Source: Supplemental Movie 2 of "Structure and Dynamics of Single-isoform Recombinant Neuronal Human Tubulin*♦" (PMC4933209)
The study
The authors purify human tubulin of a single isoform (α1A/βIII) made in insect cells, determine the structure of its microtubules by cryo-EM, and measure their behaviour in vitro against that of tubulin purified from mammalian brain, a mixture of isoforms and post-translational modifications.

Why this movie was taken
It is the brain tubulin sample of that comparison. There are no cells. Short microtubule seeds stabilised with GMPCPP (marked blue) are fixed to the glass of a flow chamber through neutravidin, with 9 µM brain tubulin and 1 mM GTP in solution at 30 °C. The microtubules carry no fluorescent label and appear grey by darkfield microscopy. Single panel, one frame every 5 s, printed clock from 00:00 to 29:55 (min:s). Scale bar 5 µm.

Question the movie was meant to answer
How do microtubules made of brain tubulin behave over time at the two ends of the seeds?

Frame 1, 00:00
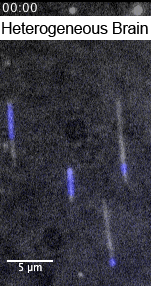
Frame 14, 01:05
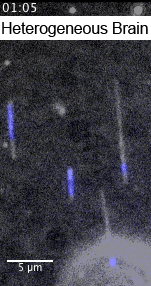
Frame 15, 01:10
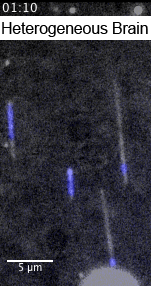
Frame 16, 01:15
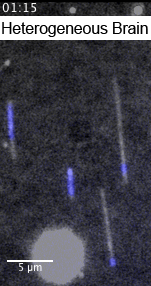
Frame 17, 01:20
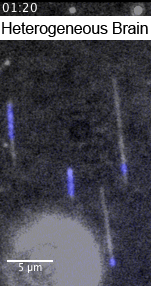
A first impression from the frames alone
Collapses stop at a hidden stable segment, and its asymmetry may be an accidental polarity mark. In the frames, seven of eight large collapses end at nearly the same place on each microtubule: 2.2-2.6 µm past the label on the lower, 2.5-2.7 µm on the upper and 1.7 µm on the longer seed. The longer seed's small losses end at its same place. On the two short seeds this stable stretch is longer than the labelled part. The upper seed also has a stub of about 1 µm at its other end that barely changes for some 26 min. It is established that GMPCPP lattice resists depolymerisation. Inference: seeds may carry unlabelled or weakly labelled GMPCPP lattice that grew mostly from the plus end (about 2.6 µm against 1 µm on the upper seed). Measured 'return to seed' and regrowth would then start from an invisible template. Less likely, neuronal isoforms or modifications make a stable GDP stretch.

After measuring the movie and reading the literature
Microtubule collapses stop at an unmarked stable stretch
In this one field of brain-tubulin microtubules, 7 of 8 large collapses stopped at a fixed place 2 to 3 µm before the blue mark, most likely because the stable seed is longer than the part that carries the label.

What the stretch is made of cannot be tested here: there is no washout and no picture of the seeds before tubulin was added. My one attempt at an indirect test, asking whether the stretch is tied to the glass, failed its control. What follows separates what is seen from what is inferred.

Microtubules grown from GMPCPP seeds normally shorten back to the seed, because GDP lattice falls apart and GMPCPP lattice does not. In this brain-tubulin field they stop short of the blue that should mark the seed. Kymographs show it plainly. The upper microtubule stops three times, at about 2.8, 2.62 and 2.70 µm past the label. The lower stops at 3.40, then 2.68, 2.51 and 2.50 µm. The longer seed's active end returns to 2.06-2.26 µm after one large and several small losses. Seven of eight large collapses thus cluster; random stops would do so with p = 2e-5. Two details go against the first reader: the upper seed's other stub varies between 0.6 and 1.2 µm, and the longer seed's slow end stops at three different places.

In the α1A/βIII movie the same fit puts stops and rests of 7 of 7 seeds within 0.44 µm of the label, and the brain kymograph of Fig 4C returns, by eye, to about the blue. The offset therefore belongs to this field or seed batch as far as can be seen. A shifted overlay cannot produce it, because stable lengths exceed labelled lengths by different amounts, and no consistent weak label appears in the stretch.

I infer an unlabelled, GMPCPP-containing segment joined to the labelled core. In 4 of 4 seeds the longer hidden part lies on the faster or more dynamic end, as elongation from the core would give. Whether that happened while seeds were made or in the chamber, from carried-over GMPCPP, is open. The stretch is still, but so is ordinary lattice in the control movie, which nevertheless collapses to the label. Stillness therefore proves no attachment, and sticking to glass becomes a weaker rival. A special GDP lattice made by brain isoforms is unlikely.

The paper does not mention it. That GMPCPP lattice stops shortening is known (PMC3260198; PMC7423891), and two-segment GMPCPP seeds are made on purpose (PMC11588424). What remains is a technical caution from four seeds in one field: the label can understate the template. Growth slopes and catastrophe counts should be unaffected; lengths measured from the blue edge would not be.

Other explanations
1. GMPCPP carried into the chamber made a mixed, stable first extension from unlabelled tubulin before filming (about 22%, inside the 72%). For: fast/slow-end asymmetry, similar lengths on three seeds, lower stops moving inward (3.40, 2.68, 2.51, 2.50 µm). Against: absent in the α1A/βIII field, and in Fig 4C by eye; no inward trend on the longer seed. Not excluded.
2. Annealing of labelled and unlabelled seeds (about 8%, part of the 45%). Against: fast end favoured in 4 of 4.
3. GDP lattice stuck to glass and protected there (about 12%). For: one abstract says a rigor-kinesin surface stabilises GDP microtubules (PMC3921467). Against: on α1A/βIII seed A, equally still lattice over 6 µm collapsed fully to the label.
4. Overlay misplacement or display threshold (about 10%). For: the α1A/βIII overlay is itself offset by up to about 0.4 µm. Against: no shift gives extra lengths of about 3.5, 2.5, 2.5 and 0.7 µm; the fluorescence noise floor is visible.
5. Stable GDP stretch due to brain isoforms or modifications (about 4%). Against: by eye the Fig 4C brain kymograph returns to the blue.
Remainder (2%): unknown.

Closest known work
Nearest: PMC3260198 (opened). Deliberate, labelled islands of mixed GTP/GDP/GMPCPP lattice stop shortening and cause rescue. Same: GMPCPP-rich lattice halts collapse. Differs: here the stretch is unlabelled, joined to the seed and unreported.
PMC7423891 (opened): collapse slows and pauses with GMPCPP content. Same principle; no hidden seed.
PMC11588424 (opened): GMPCPP seeds with dim and bright segments made as polarity marks. Same geometry as proposed here, but by design and with a plus-end cap.
PMC5576077 (opened): preparation and storage alter lattice integrity; no unlabelled seed segment in the passages read.
PMC3921467 (abstract only): rigor-kinesin surface stabilises GDP microtubules.
What is left as new: only that, in this published field, label and apparent stable template differ by 2-3 µm.

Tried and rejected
- Anchoring from sideways motion: rejected after its control failed. Its own fits were also mixed: clamp positions 140.3, 140.2, 149.5 and 150.4 px (stop 139, label 163.5) and 237.1, 233.8, 236.4 and 248.3 px (stop 235, label 258); 2 of 8 fitted the label edge slightly better.
- Moving overlay or drift: overlay static, stops repeat over 25 min.
- One overlay shift: cannot change lengths.
- Weak label: none consistent; +2.7±1.0 on the lower seed.
- Edge-fit bias: same fit gives no more than 0.44 µm in the control movie.
- Brightness step as proof of another lattice: brightness falls gradually outward, not used alone.
- Inward erosion with each collapse: lower seed only.
- General property of brain tubulin: contradicted by eye in one kymograph, Fig 4C.

